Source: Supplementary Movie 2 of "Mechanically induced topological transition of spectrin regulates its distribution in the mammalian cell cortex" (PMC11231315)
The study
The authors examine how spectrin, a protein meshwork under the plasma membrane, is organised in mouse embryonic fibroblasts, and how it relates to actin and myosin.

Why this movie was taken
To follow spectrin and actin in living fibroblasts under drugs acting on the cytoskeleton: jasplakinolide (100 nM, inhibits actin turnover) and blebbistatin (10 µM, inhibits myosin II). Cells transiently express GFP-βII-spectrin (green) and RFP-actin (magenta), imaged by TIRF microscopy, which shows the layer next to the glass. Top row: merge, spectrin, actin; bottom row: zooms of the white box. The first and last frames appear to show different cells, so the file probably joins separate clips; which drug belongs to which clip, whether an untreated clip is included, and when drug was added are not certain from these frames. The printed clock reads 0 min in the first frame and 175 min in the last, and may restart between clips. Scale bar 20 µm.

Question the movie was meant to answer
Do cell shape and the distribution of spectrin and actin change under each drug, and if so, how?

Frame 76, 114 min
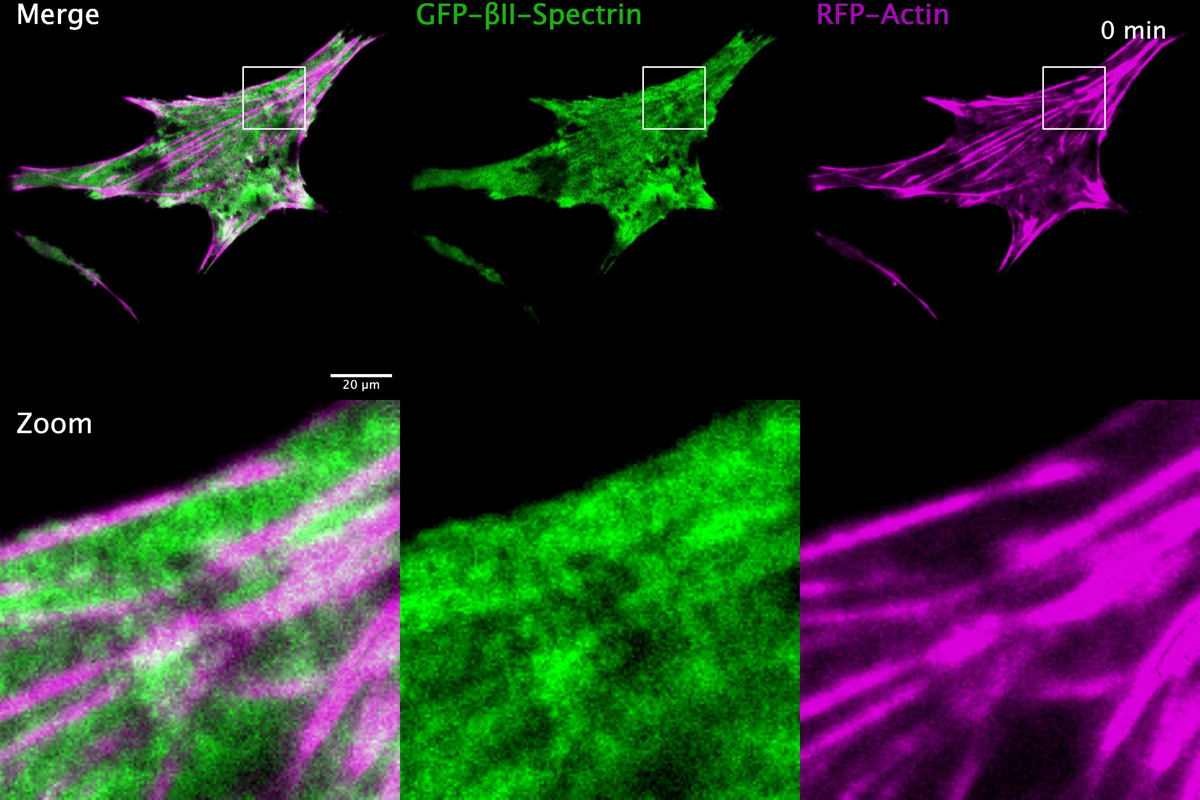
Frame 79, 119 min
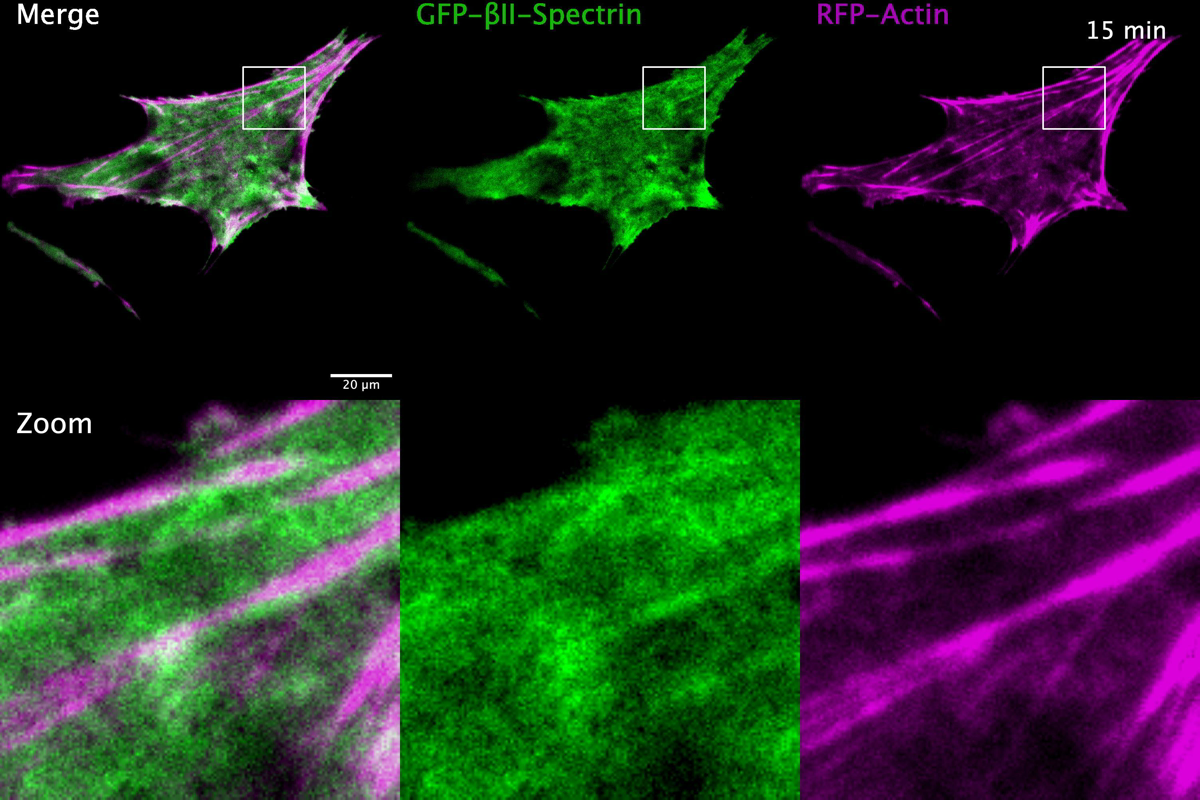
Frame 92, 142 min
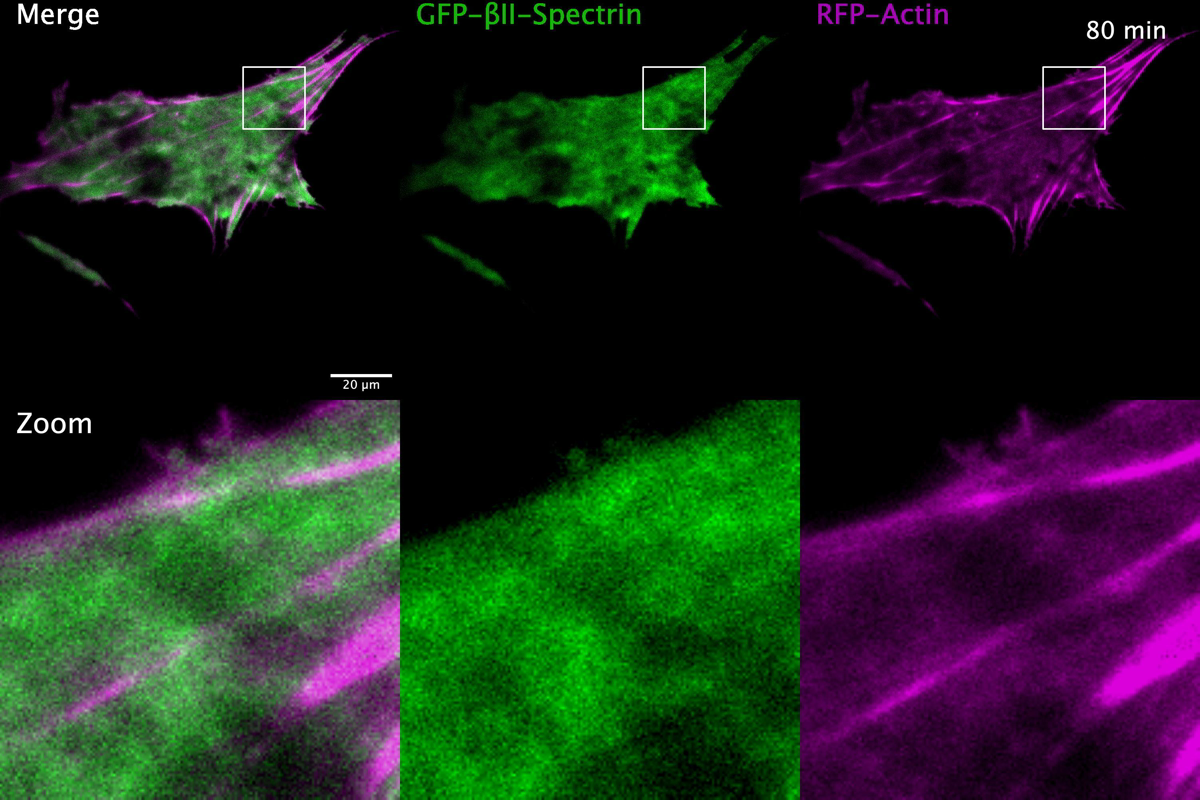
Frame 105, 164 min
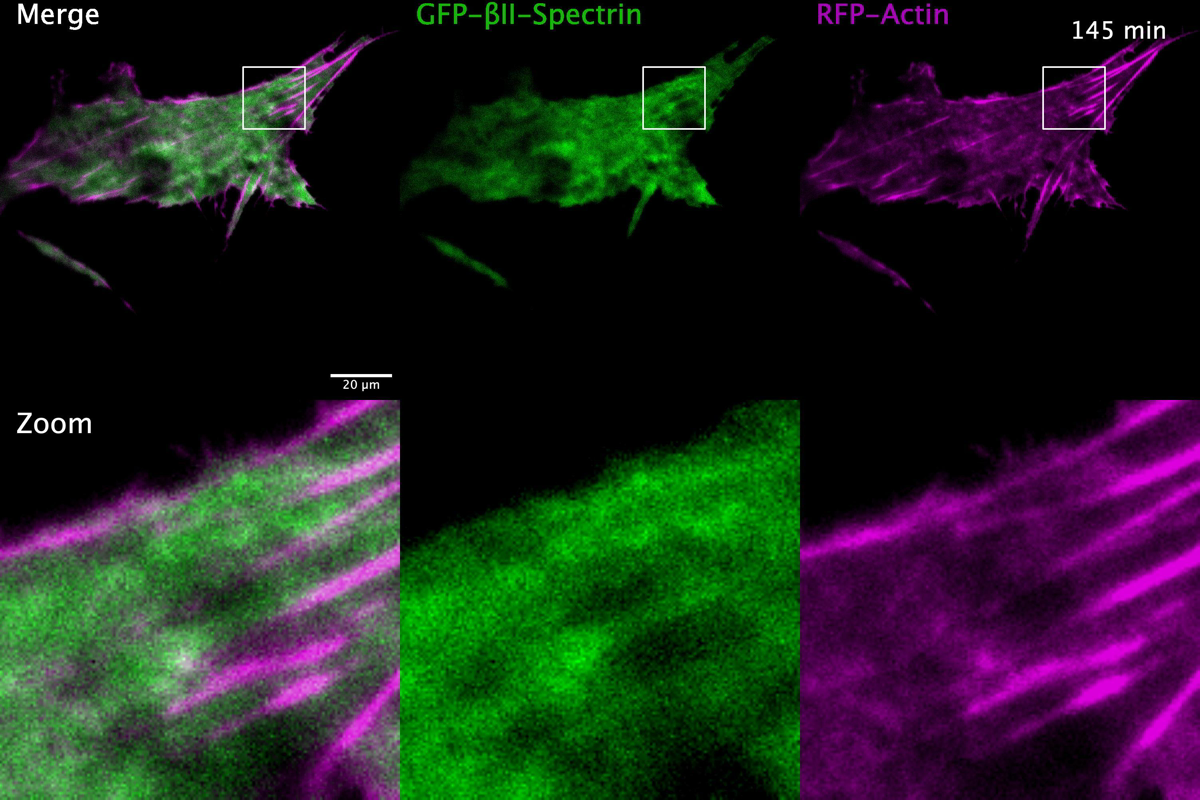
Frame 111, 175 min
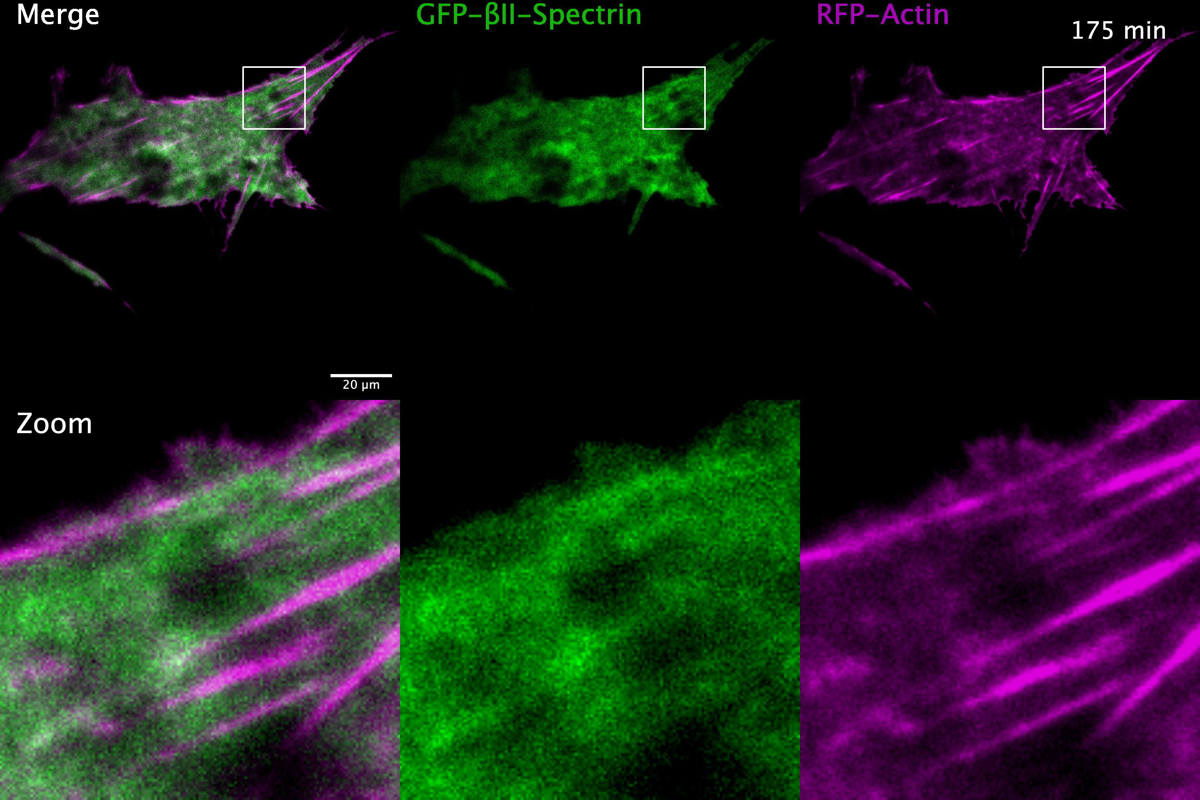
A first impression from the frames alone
Bundles and spectrin clustering recover despite the named myosin inhibitor, perhaps because imaging light inactivates it. Seen: actin bundles thin and spectrin smooths until about 60 min. From about 100-115 min several clear parallel bundles extend inward, the edge cable sharpens and the spectrin cluster regains contrast. Known: blebbistatin is inactivated by blue light and can form toxic products, and GFP imaging normally uses blue light. Inference: the apparent reversibility may report returning contraction as the drug is lost in the illuminated area, which would turn the late clip into an accidental washout, or else adaptation under partial inhibition.

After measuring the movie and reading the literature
Partial, one-sided bundle return under blebbistatin
In the one blebbistatin-treated cell shown, actin bundles and spectrin contrast partly return late on, mainly on one side of the cell and where surviving bundles shift into the zoom box, while the rest stays smoothed; whether imaging light weakened the drug was not tested and the pattern gives it little support.

The tests that would decide the cause, an unlit cell, a photostable inhibitor or a force readout, are not available. What follows concerns one blebbistatin-treated fibroblast, the only measurable one in the movie.

A late return is visible, but partial and one-sided. In the zoom box, actin contrast falls to a trough near 100 min and regains its early value by 175 min; spectrin contrast goes from about 0.19 to 0.12 and back to 0.18. One spectrin patch rises from 1.48 to 2.03 times the local median, and in absolute brightness from 167 to 206, between 100 and 150 min.

Across a fixed mask of the whole cell, about 37% of the lost spectrin contrast returns. The gain is mainly on the right, where actin contrast also reaches its starting value; elsewhere actin keeps declining. A measure approximating the authors' cluster area shows a temporary rise around 100 min but ends low, near 0.2 of its start. Cell area stays high, though the cell reaches the frame edge, so this says little about contraction.

Much of the zoom change has a visible source. Thick bundles survive in the upper-right tail throughout. Kymographs show one shifting across the fixed box and dividing, while another enters from below. Spectrin is darker where they lie, which sharpens the patch beside them. Fixed boxes in one untreated cell change about as much over similar windows, so a change of this size is not in itself unusual. I infer rearrangement of surviving bundles under a moderate dose, exaggerated by the crop. Against a passive account, the right-hand notch deepens by about 5 um and the patch truly brightens, so residual or returning contraction is possible.

Light damage to blebbistatin is well documented, and other authors kept treated cells dark for that reason. Here it has limited support. The whole field was lit, yet the left and centre actin do not return. Deliberate washout in the paper raises cluster area about threefold within roughly 40 min and increases spectrin-myosin correlation. The mean of ten cells stays low to the end, though a mean could hide one cell. Total 488 nm exposure is estimated at seconds, without known power. Slow drug loss or adaptation also remains possible.

The paper shows this cell in Fig. 4C; I found no report of late recovery. The proposed mechanism is already known, and the only new element is a partial one-sided return in one cell, with its cause undetermined.

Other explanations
The decisive tests cannot be run here: an unlit cell, a photostable inhibitor, or traction/myosin readout.

1. Light inactivates the drug and contraction returns (about 15%).
For: blebbistatin spectra change under 480 nm light (5-15 min continuous irradiation); a 488 nm line was used; partial gain, notch deepening and patch brightening.
Against: all of the field was lit but actin at x<220 keeps losing contrast; deliberate washout raises cluster area about threefold within about 40 min (n=6-7), unlike here; the n=10 mean trace stays low. A one-sided response does not exclude it, since tails may recover first. Inference: 36 exposures of 100-400 ms give only 4-14 s of 488 nm light, and drug should diffuse back; laser power is not given.

2. Gradual drug loss (precipitation, adsorption) or adaptation under partial inhibition (about 20%).
For: solubility about 9-10 uM, near the dose; partial return on one side.
Against: no return on the left or centre for actin.

3. Focus, bleaching or display scaling as main cause (about 5%).
For: soft 60 min frame; 19% signal loss.
Against: multi-frame trough and moving bundle positions.

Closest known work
Nearest: PMC3396643 (opened). REF52 cells were kept dark because blebbistatin is photounstable; after washout, actin bundles return in 3-5 min; at 75 uM some myosin activity presumably remains. Same: bundle return and the light concern. Differs: deliberate washout, no spectrin.

PMC4886532 (opened): blebbistatin changes under 480 nm light, is phototoxic and poorly soluble; para-aminoblebbistatin is photostable. Cites Kolega 2004 and Sakamoto 2005 (not opened).

PMC7547731 (opened): spectrin and actomyosin under blebbistatin in fibroblasts; no late recovery in the passages read.

PMC11231315 (source): fast cluster rise on deliberate washout.

LEFT AS NEW: only a partial, one-sided late return without declared washout, in one cell, with no cause shown.

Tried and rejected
1. My first conclusion, that the cell outside the zoom does not recover: withdrawn. A fixed-mask test shows partial spectrin return, mainly right-sided.
2. Calling it purely a fixed-crop artefact: withdrawn for the same reason.
3. Area plateau as evidence of no contraction: weakened, as the cell touches the left frame edge.
4. Bleaching: normalising intensity makes the cluster-area fall much smaller and leaves a temporary rise at 85-105 min.
5. Minimum-based rebound statistic: dropped, biased upward and only 2 control boxes; replaced by fixed windows.
6. Positive control, first frames placed at the end, same mask: late/mid spectrin 1.27, actin 1.11, against real 1.11 and 1.03. The actin range is narrow, so this test is weak for actin.
7. In the jasplakinolide clip the same ratio is 1.26 (actin) and 1.01 (spectrin), so a rise in this actin measure is not specific to recovery.
8. The lower-region box rises strongly (actin 0.309 to 0.500, spectrin 0.208 to 0.395) but includes retracting edges; not relied on.
9. Solidity was noisy. No unlit cell exists in the files.

